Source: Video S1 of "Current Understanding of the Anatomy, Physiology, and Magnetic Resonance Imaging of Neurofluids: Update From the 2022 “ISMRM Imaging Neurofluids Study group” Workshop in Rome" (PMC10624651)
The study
A review of how blood, cerebrospinal fluid (CSF) and interstitial fluid move in the brain and spine, and how they can be imaged. This movie comes from an earlier study that the review cites; the species is not stated with it, but is probably mouse.

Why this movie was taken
Much of the anatomy of the perivascular spaces, the fluid spaces around brain vessels, has been described in fixed tissue. The movie follows a tracer placed in the CSF while the animal is fixed by cardiac perfusion with 4% paraformaldehyde. The review does not give the colour key: green is probably the CSF tracer and red probably a label in the blood; bright green dots may be tracer particles, but this is unsure. It is a single panel, probably in vivo two-photon imaging. The printed clock runs from 0.0 to 9.2 min; the start of perfusion is not stated. Scale bar 30 µm.

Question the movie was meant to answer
Does the distribution of the CSF tracer around brain vessels change during perfusion fixation, and if so, how and when?

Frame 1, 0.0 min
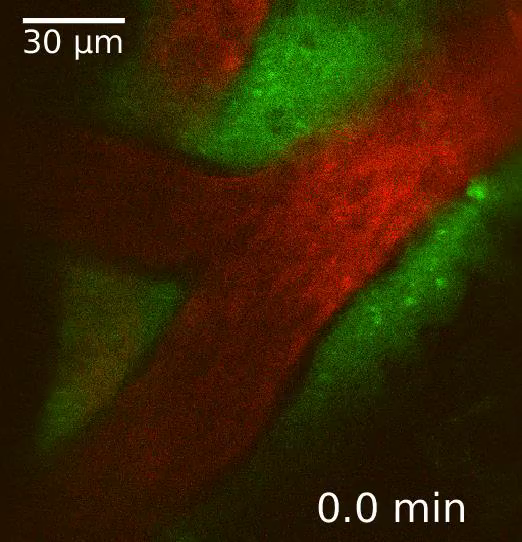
A branching vessel at the brain surface, probably a pial artery, carries labelled blood, while CSF tracer fills the perivascular space along its flanks and in the crotches of the branch. The trunk's lumen is roughly 45 µm across, and a thin unlabelled band of a few micrometres separates it from the tracer in places. That band is probably the vessel wall, with endothelium and smooth muscle keeping the two fluids apart. Part of another vessel lies beyond the upper tracer pool.

In living mice, CSF moves along such arteries, pulsing with the heartbeat, and the width of the space depends on the balance between vessel diameter, fluid pressure and the surrounding tissue. Perfusion fixation replaces blood with paraformaldehyde, stops the heart and crosslinks tissue, so it could change that balance and push tracer elsewhere. The experiment asks whether fixed anatomy still shows the living space.

At this moment the perivascular space is open: tracer forms broad pools, about 14-18 µm wide on the narrower flank of the trunk, and the lumen still holds its label. This suggests little or no washout, though one frame cannot show flow or whether perfusion has begun. The bright dots may be suspended particles; the larger one at the wall could be a particle cluster or a tracer-laden perivascular macrophage.

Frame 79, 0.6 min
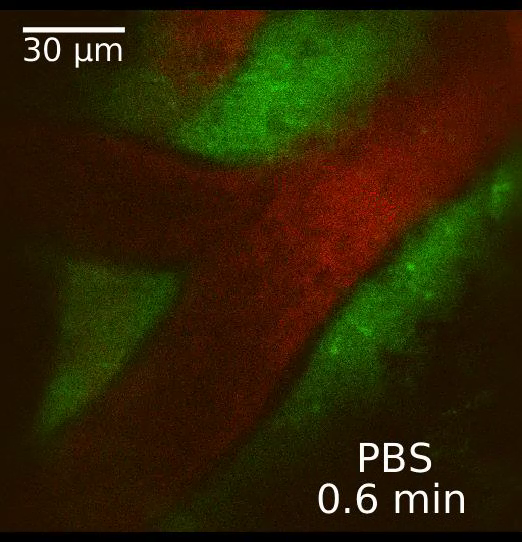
PBS has begun replacing or diluting the blood, while the CSF tracer stays beside the artery. The PBS label first appears at about 0.5 min, so the opening frames probably show the vessel before perfusion, and this is the saline flush that usually precedes fixative. The plasma label fades in the trunk, starting slightly before the label appears. Earlier, dark streaks ran along the lumen, probably unlabelled red cells in moving blood; these are now largely gone, consistent with fewer cells or altered flow. A slight focal shift could add to the dimming, but the tracer remains bright.

The perivascular pools remain open and the artery keeps its calibre: the tracer edges on the two flanks shift the same way by about 1-3 µm, and the unlabelled width between them stays at 44-54 µm depending on the position along the trunk. That shared shift is tissue drift rather than the narrowing a fall in pressure might have caused. The bright cluster at the wall moves about 6-7 µm along the trunk, mostly near the end, suggesting local movement of wall or fluid. No major tracer redistribution has accompanied early washout.

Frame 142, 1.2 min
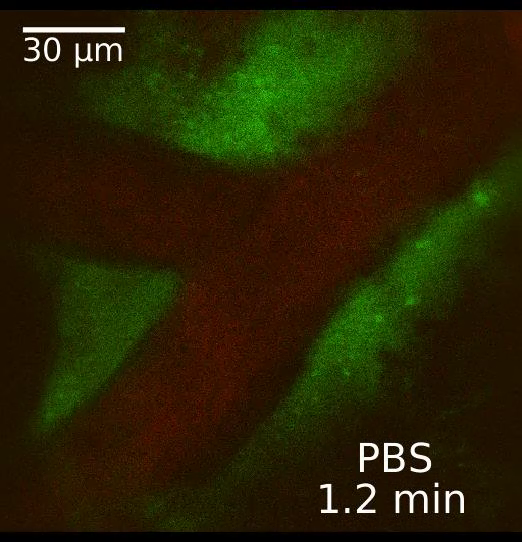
Saline and labelled blood are competing for this artery during the flush, and the flush has not emptied the surrounding CSF space. The trunk's plasma label fades steadily over about half a minute, but from about 0.8 min both daughter branches switch between labelled and nearly clear. The labelled pulses come to recur about every 4 s and shorten to a second or two, while the tracer in the crotch holds steady, so this reports changing lumen contents rather than focus. Each pulse returns the branches almost to their pre-flush brightness although the trunk has fallen to about a fifth of its own. The pulsed blood is therefore probably less diluted than the trunk's and may come from the branch side, by to-and-fro flow or a collateral; flow direction is not resolved. The label in the lower branch now is one late pulse, not a lasting remnant.

The trunk keeps its width, and its tracer pools stay open. Around the neighbouring vessel, which has also lost its label, tracer now occupies part of the former lumen profile. That vessel may have narrowed or sunk slightly, letting CSF in beside it, though a focal change could look similar.

Along the trunk's flank, the bright cluster and nearby dots creep together about 5 µm toward the branch point, while the crotch holds still. This suggests local sliding of the outer wall or perivascular tissue, rather than whole-field drift or brisk CSF flow.

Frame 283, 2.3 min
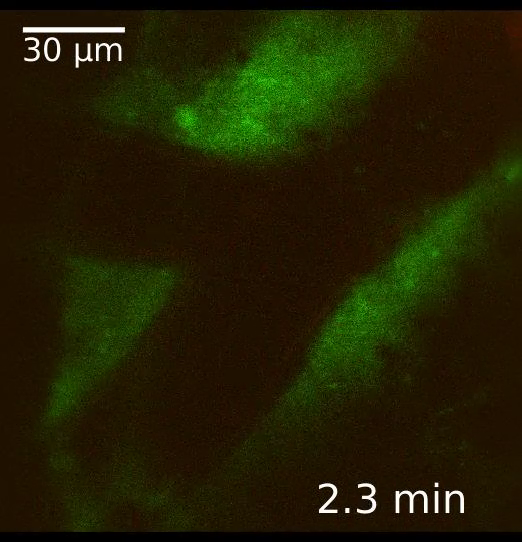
The artery's lumen is now cleared of plasma label, and the CSF space around it remains open. The last label disappears between 1.2 and 1.4 min, so nothing later reports flow inside the vessel. No fixative label has appeared, so PFA arrival cannot be timed. The tracer pools keep roughly their size, arguing that loss of blood alone does not collapse the space. Faint tracer now also lies across the far end of the lower daughter branch, which may have narrowed or sunk there.

Fluid in the space is probably drifting slowly from the branches toward and along the trunk. A bright body beside the other daughter branch moves steadily about 25 µm toward the junction in about a minute, rather fast for a crawling macrophage, so it is more likely a carried particle cluster. The cluster on the trunk's opposite flank holds still until about 1.9 min, then moves roughly 11 µm away from the junction, reversing its earlier creep. The two thus travel the same way along the vessel on opposite flanks, which fits one slow current. If the wider trunk feeds the branches, that current runs against the blood's normal direction. In living mice, CSF around pial arteries instead moves with the blood, at about 16-18 µm/s on average (PMC7979157).

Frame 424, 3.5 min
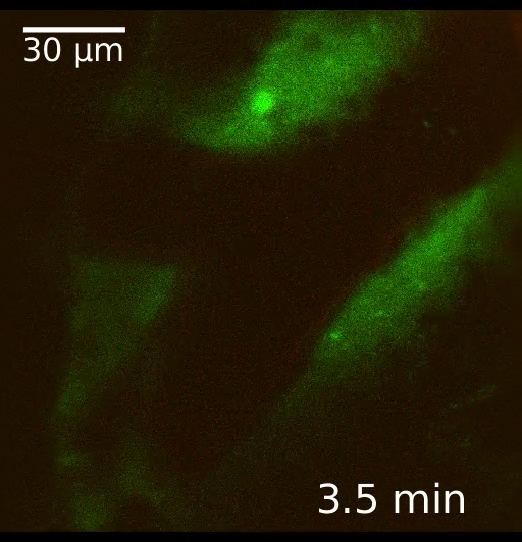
The CSF around the artery is now redistributing unevenly. The crotch of the branch dims steadily, and tracer fades along both daughter branches, while the pools beside the trunk stay bright and broad. That difference argues against simple bleaching. Either tracer is leaving the branch region, or the region is shifting out of focus; the crotch margins and nearby tracer move about 3 µm toward the trunk, so tissue motion contributes. The opposite pool also loses its distal end, but nothing yet looks like collapse.

The bright body keeps travelling about 23 µm along the flank from the daughter branch toward the trunk, at up to roughly 0.6 µm/s until about 2.9 min, then slows and stops by 3.3 min. Slow fluid drift probably carried it until the drift weakened or it snagged; crosslinking is possible, but no PFA label has appeared. A small dot on the opposite flank still shifts after that, so motion has not clearly stopped everywhere.

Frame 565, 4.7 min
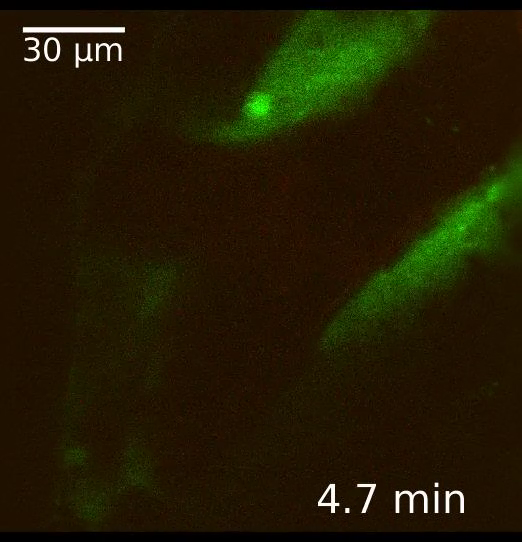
The CSF space is now losing visible tracer beside the trunk as well as around the branches. The crotch of the junction fades to a trace, and both trunk pools shorten at the junction end and slim slowly over the minute. The pool on the right flank narrows from roughly 14 to 10 µm, mainly from its outer side, while the opposite pool draws back a few micrometres from the lumen. The tracer that remains is still bright, so the fluid space is probably shrinking or emptying in this plane; tissue sinking or tilting out of focus is still possible. Arterial swelling alone would not explain loss from the outer side.

Small dots in the right-flank pool still move, one by about 7 µm away from the junction by 3.9 min before it is lost. This is the direction in which the larger bodies drifted earlier, and it fits fluid or tissue shifting along the trunk with the retreating tracer, so fixation has not locked everything yet. The large cluster across the trunk barely moves and is probably attached. With no PFA label visible, fixative arrival remains a plausible but unproven cause.

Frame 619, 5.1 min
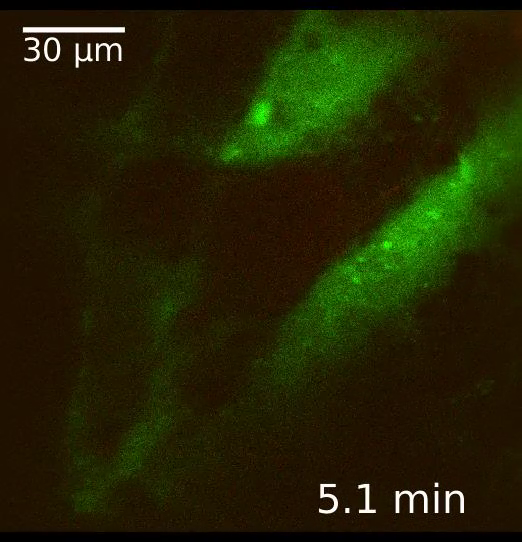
The artery now narrows sharply, and CSF tracer fills the ground it gives up. The right-flank pool keeps slimming until about 4.9-5.0 min. Then, within seconds, its inner edge moves toward the lumen while its outer edge stays roughly put, and the opposite pool and the crotch also move inward. The unlabelled width between the trunk pools falls from about 48-58 to 31-41 µm along the trunk, and the right-flank pool widens from about 10 to 16-19 µm. Convergence from several sides argues for constriction over simple drift, although tissue rising back into focus may contribute.

Tracer also returns faintly along the daughter branches and beyond the junction. A shrinking artery leaves volume that CSF must fill, so fluid is probably being drawn in. No PFA label has appeared, so fixative need not be the trigger. A pressure drop could do it, and so could lack of oxygen: in ischaemic mouse brain, a spreading depolarization is followed within about 30 s by marker influx from CSF at about 5 min, attributed to strong vasoconstriction (PMC11163777). Here the narrowing comes about 4.5 min after the saline flush began, a similar delay, but nothing records depolarization.

The slow loss noted earlier was therefore at least partly reversible, not lasting collapse. Dots now scattered through the widened pool may have arrived with the fluid or come into focus.

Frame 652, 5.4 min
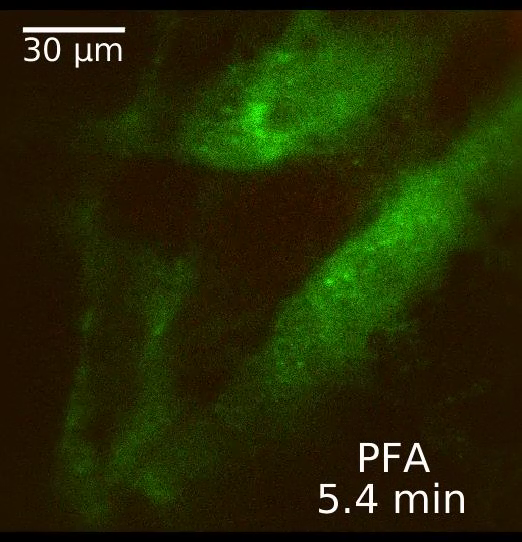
Fixative perfusion is now labelled, from about 5.2 min, and CSF tracer goes on filling space around the artery. The narrowing began at 4.9-5.0 min, about a quarter of a minute before the label. Either the label lags (the plasma label also began fading before the PBS label), or a pressure change during the switch triggered it, or the blood-starved tissue did so independently, as in ischaemic constriction. The timing cannot choose among these, and it does not point to PFA chemistry in particular.

The right-flank pool's inner edge advances only about 4 µm more, leaving an unlabelled width of about 24-36 µm, so the fast narrowing has largely given way to spread along the vessel. The pool lengthens some 15 µm toward the junction, the opposite pool about 10 µm, and tracer outlines the daughter branches more clearly. Fluid is probably refilling the branch region, although tissue rising into focus could contribute.

The dots in the right-flank pool keep changing arrangement over seconds, so fluid there still seems mobile. The attached cluster stays put but now extends into a crescent around a dark body, perhaps a cell or strand collecting particles.

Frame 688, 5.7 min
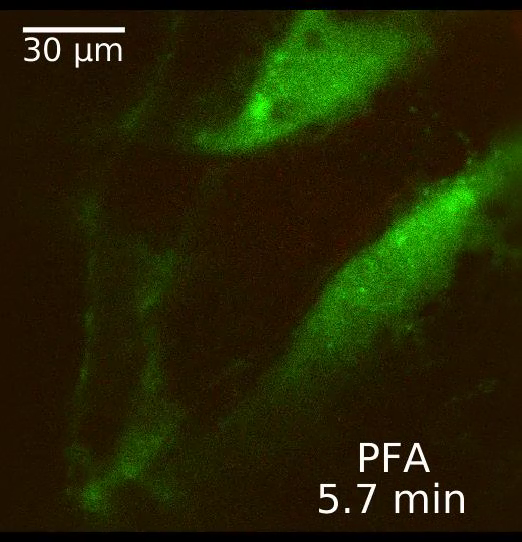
The narrowing is reversing fast, so the artery has not yet been fixed at its new calibre. Both trunk pools retreat from the lumen, most clearly after about 5.6 min, and the unlabelled width between them rises from roughly 24-36 µm at its narrowest to about 41-50 µm, most of the way back to its earlier value. Faint tracer over the far trunk clears too. Restored perfusion pressure or relaxing smooth muscle could re-expand the vessel, pushing CSF aside; no lumen label remains to test this.

Expansion alone does not explain everything. The right-flank pool also draws back from the junction, the opposite pool loses its outer margin, and tracer along one daughter branch thins to a line. The remaining pools are brighter and sharper-edged, so tissue movement through focus probably contributes.

Dots in the right-flank pool rearrange until at least 5.6 min, so the fluid is not immobilised. Several dots now lie across the far trunk, perhaps left on the wall as fluid withdrew. The refilling seen earlier was therefore, at least in part, transient.

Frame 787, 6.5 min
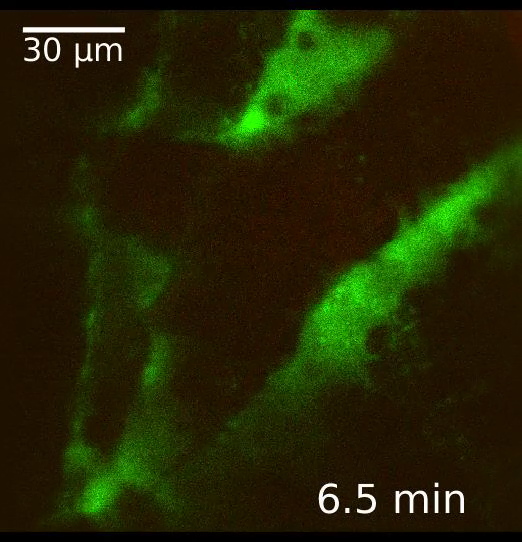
The artery returns to about its original width early in this interval, while the space around it is remodelled slowly and unevenly. The unlabelled width between the trunk pools reaches about 43-55 µm by 6.0-6.2 min, close to the value before the flush, and then holds or begins to shrink slightly near the junction. The earlier narrowing was thus reversible and not fixed in place. The PFA caption goes off at about 5.9 min; it probably marked the switch, so perfusion need not have stopped.

Tracer gathers into smaller, brighter pools. The opposite pool loses about 10 µm at its far end, while the right-flank pool thins along the far trunk and develops a notch on the lumen side by 6.4 min. Local wall bulging or stiffening tissue could divide the space this way. Yet tracer brightens in the crotch and along the daughter branches, so fluid may be shifting there, or tissue may be moving into focus.

Round bodies about 5-7 µm wide now stand out as tracer-free, probably cells that exclude it. The attached cluster slides about 4 µm toward the junction, so the tissue is not yet rigid. Dots in the right-flank pool become hard to follow, leaving fluid motion uncertain.

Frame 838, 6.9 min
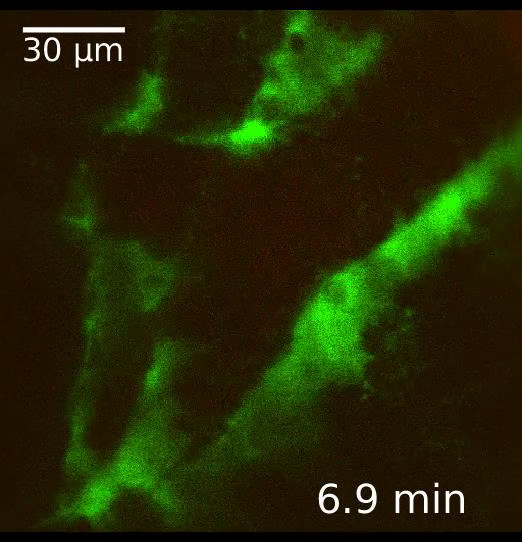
The CSF space keeps deforming about a minute after the PFA caption disappeared, and tracer now leaves some parts as it fills others. In the right-flank pool, tracer extends toward the junction, mostly after 6.8 min, and its inner edge bulges 1-2 µm toward the lumen, while it withdraws from the outer side. The opposite pool dims and turns patchy. Its edge draws back slightly from the far trunk but advances about 2-3 µm toward the lumen nearer the junction. There, the two flanks converge and the unlabelled width falls by about 4 µm, which shared drift cannot explain; the artery may be starting to narrow again locally. Beside the far trunk the width hardly changes, so fluid is more likely being squeezed unevenly as the tissue deforms than by a uniform change in calibre.

The attached cluster slides another 4-5 µm along the margin, and the tracer-free bodies shift about 3 µm, so the tissue remains pliable. Yet two dots over the trunk barely move, which argues against whole-field drift; tilting through focus could still explain some of the dimming. A new tracer-free patch in the right-flank pool is probably a cell coming into the plane.

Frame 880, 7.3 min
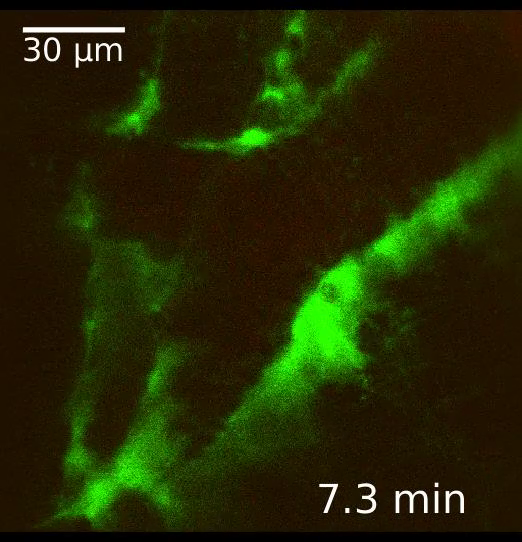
The CSF space is now breaking up into separate compartments, while the artery narrows slightly near the junction. The opposite pool empties from within: its broad interior fades progressively from about 7.0 min, leaving a thin tracer line along the trunk and a beaded network on the outer side. The unlabelled width beside the junction falls by another 3 µm or so, from both sides, so arterial expansion is unlikely to have squeezed the pool out; an artery giving up room should instead have let fluid in. The surviving strands are probably fluid caught between cells or leptomeningeal membranes, though a membrane entering the focal plane could look similar.

In the right-flank pool, both segments brighten at first. After about 7.1 min the far segment dims and thins, while the part nearer the junction keeps brightening without widening much. Tracer may be shifting toward the junction past the tightening notch, or collecting in a deepening pocket; tilting through focus remains possible. The tracer-free cell there moves only 2-3 µm, and the crotch barely changes, so the remodelling is local and continuing.

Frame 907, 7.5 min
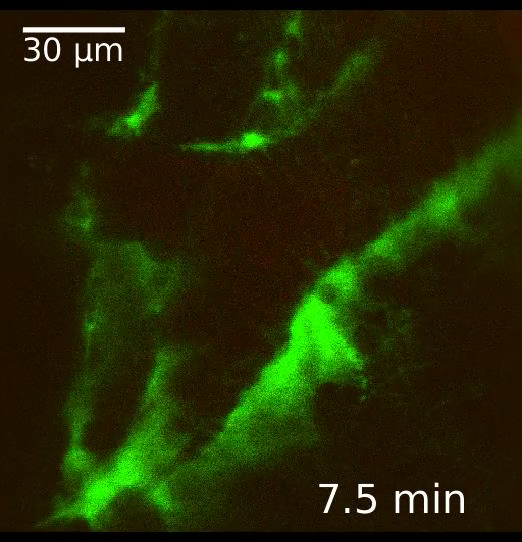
CSF tracer continues to shift toward the junction along the right flank. Over about 10-15 s, the bright part of this pool lengthens by roughly 20 µm toward the branches, filling a strip that was only dim before, while the far segment dims and thins and the area around the tracer-free cell pales. The strip brightens largely within its existing margin, so fluid is probably being squeezed along an already open channel rather than the artery drawing back to make room. The opposite pool also dims slightly.

The tracer-free cell and the beaded outer edge move by no more than about 1-2 µm, so sideways drift cannot explain the shift. However, dimming at the far end of both flanks with brightening nearer the junction would also fit tissue tilting through the focal plane. A darker cleft now partly divides the bright pool, probably a cell or membrane fold becoming visible. About 1.5 minutes after the PFA caption disappeared, tracer still has not settled into a fixed pattern.

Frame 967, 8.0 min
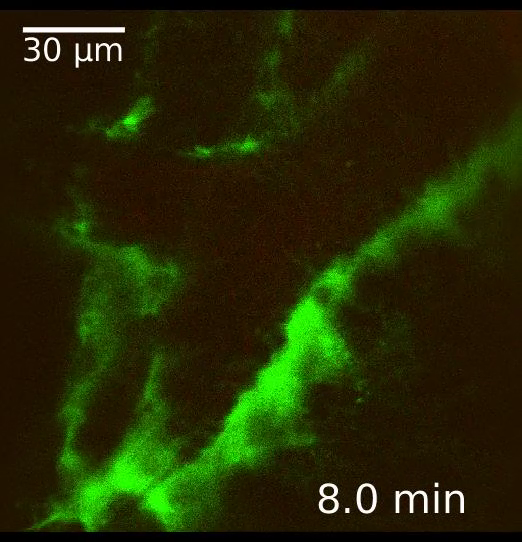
CSF tracer keeps extending toward the junction along the right flank, but more slowly, and it is concentrating into a narrow channel against the artery. Over half a minute the bright strip gains roughly 15 µm, most clearly after 7.7 min, while the outer side pales and draws back. A tracer-poor patch about 10 µm wide opens there, with a thin tracer rim around it. A cell or fold of leptomeningeal tissue is probably pressing fluid aside, or tilting into the plane.

The branch region gains too: tracer brightens in the crotch arm facing this channel and forms a more continuous strand near the other daughter branch, while the beaded network of the opposite pool fades. That again fits either fluid moving toward the branches or tissue tilting through focus.

The tracer-free cell, the trunk margin and a dot over the trunk all shift about 2 µm the same way, so the small inward edge movement is mostly shared drift, not arterial narrowing. About two minutes after the PFA caption ended, the tracer pattern is still unsettled.

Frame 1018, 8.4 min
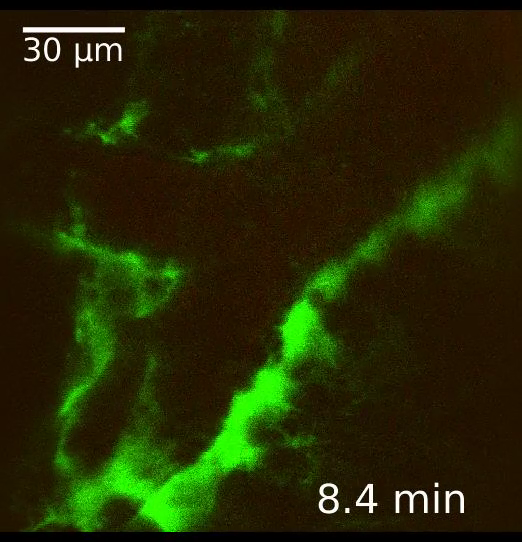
The perivascular channel along the right flank is tightening into a chain of pockets, and its tracer now runs bright all the way to the junction. Over about 25 s, the strip between the channel and the crotch fills, mostly after 8.1 min. The outer tracer-poor patch darkens into a sharply rounded gap about 10 µm wide, and a neck pinches the channel below the tracer-free cell from about 8.2 min. Cells or leptomeningeal folds are probably pressing into the space and displacing fluid lengthwise, although they could instead be coming into focus.

The branch region no longer gains as a whole: the crotch arm next to the filling channel brightens, while the other arm and central spike fade. Such close opposites favour local redistribution over simple tilt. Yet the opposite pool's network and its daughter-branch strand sharpen again, so its earlier fading was not simply drainage, and focus probably contributes.

Structures on both flanks share a 2-3 µm drift, so arterial calibre has not clearly changed.

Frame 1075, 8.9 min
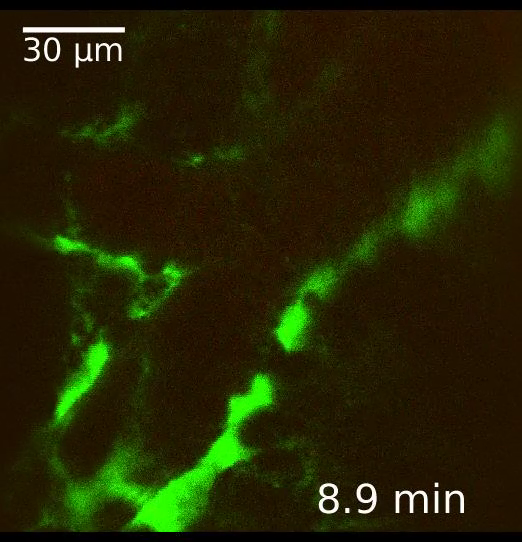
The perivascular space is now collapsing into separate pockets. On the right flank, the neck below the tracer-free cell gives way by about 8.6 min, leaving a tracer-free gap of roughly 7-10 µm. Nearer the junction, the channel thins steadily from about 10 to 4 µm at its narrowest as the rounded outer gap cuts in. Its lumen-side edge moves only 1-2 µm, so the loss is mainly from the outer side. Tissue or leptomeningeal folds are probably closing the space, rather than the artery expanding.

The opposite pool shrinks to a thin line and a small loop. The nearby daughter-branch strand condenses into a short bright strip as its ends fade. The crotch fades too, so its earlier gain did not last. Simultaneous loss at many sites fits fluid leaving this plane more than a shift toward the branches, though sinking tissue could contribute and pockets may connect out of plane.

Perfusion fixation is known to shrink the brain's extracellular space, yet PFA alone did not do so in brain slices, where lack of oxygen during perfusion was a suggested reason for the difference (PMC10521345). That space lies between brain cells, but the same doubt applies here. The most obvious closure comes about three minutes after the PFA caption ended.

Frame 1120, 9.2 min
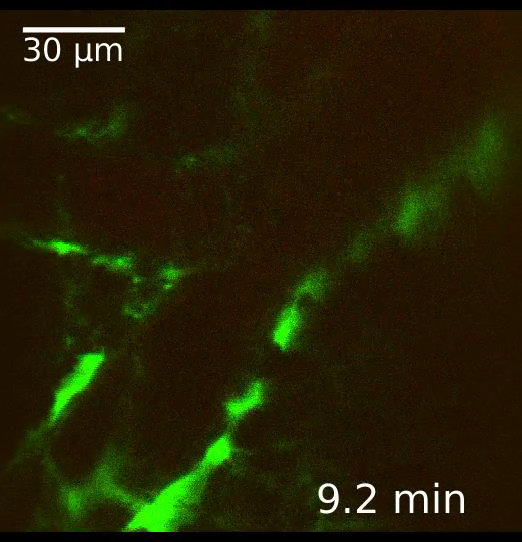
The perivascular space keeps closing into isolated pockets, with no sign of refilling. On the right flank, the neck beside the outer gap thins progressively from about 3-4 µm to a faint thread, nearly cutting off the middle pocket, which shrinks along with the pockets on either side. The gap beyond it widens by only 1-2 µm. The opposite pool's loop breaks into dots, and the crotch, outer rim and far segment dim. The daughter-branch strip stays bright, arguing against simple bleaching.

Lumen-side edges on both flanks drift together by 1-2 µm, so arterial expansion is not the main cause. Tissue or membranes are probably squeezing fluid out of this plane, though sinking tissue could contribute.

Overall, the broad pools survived blood washout, shrank before the PFA caption, refilled briefly as the artery narrowed, then largely collapsed over the following minutes. Fixed anatomy at this site would therefore misrepresent the living space, although one vessel without an unfixed control cannot show that PFA itself caused the collapse.

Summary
Cerebrospinal fluid surrounds this branching surface vessel, probably a pial artery, in a perivascular space whose shape depends on arterial calibre, fluid pressure and the surrounding leptomeninges. At 0.0 min the lumen holds plasma label and broad tracer pools flank the trunk. The PBS caption appears at about 0.5 min. As the trunk's label fades, the daughter branches alternate between labelled and clear about every 4 s, so saline and blood replace each other there in pulses. Blood label is gone by about 1.4 min, yet the pools stay open and the artery keeps its width. Bright bodies on both flanks then drift slowly from the branches toward and along the trunk, until about 3.3 min for the best tracked; if the trunk feeds the branches, this is against the blood's normal direction. From about 3 to 4.9 min the branch region dims and the trunk pools slim. At 4.9-5.0 min, just before the PFA caption (about 5.2-5.9 min), the artery apparently narrows within seconds and tracer refills the vacated space. By about 6 min the artery is back near its original width. The pools then deform unevenly while the trunk narrows slowly near the junction: the opposite pool empties around 7.0-7.3 min, and tracer lengthens toward the junction on the right flank. After about 8.4 min that channel pinches apart, leaving isolated pockets by 9.2 min.

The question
Yes: tracer distribution changes strongly during the procedure, but the movie answers only partly, because the cause stays open. The pools at 3.5 min are still broad, so removing blood did not collapse them at once, although they slimmed before the PFA caption. At 5.7 min the trunk pools remain wide. By 7.5 min the opposite pool is reduced to thin lines and the right-flank tracer is reshaped; by 9.2 min scattered pockets remain. The broad living arrangement is therefore lost mainly after the switch to fixative. Arterial expansion does not explain the late loss, because the artery had already regained its width and did not widen again near the junction. Tissue moving through focus may contribute, and one plane cannot measure volume. One vessel without a saline-only control cannot separate PFA chemistry from pressure loss, lack of oxygen or death. In brain slices PFA alone left the extracellular space unchanged (PMC10521345), so the chemistry should not be assumed to be the cause.

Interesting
1. Rapid arterial narrowing draws tracer inward at 4.9-5.0 min and is undone by about 6 min. Smooth muscle may contract, or pressure may dip during the switch. Another possibility is a spreading depolarization in the oxygen-starved cortex: in mouse ischaemia it precedes CSF influx at about 5 min, attributed to vasoconstriction (PMC11163777), close to the 4.5 min delay after the flush began here. I am confident of the inward movement, less of its cause. Recording cortical potential and perfusion pressure, labelling the vessel wall, and running saline without fixative would separate these.

2. The space closes as pockets separated by necks, with tracer-free round bodies nearby; similar dark bodies sit in the opposite pool at 0.0 min. Cells or leptomeningeal folds may set where it pinches. The pinching is clear, the cause a guess. Volume imaging with macrophage and leptomeningeal reporters, plus correlative electron microscopy, would test it.

3. Remaining pockets at 7.5 and 9.2 min look brighter than the original pools. Fluid may leave while tracer is retained, or fixative may bind tracer to proteins; better focus or clearer tissue could also explain it. My confidence is low. Comparing fixable with non-fixable tracers, alongside photobleaching recovery, would show whether tracer is concentrated or immobilised.

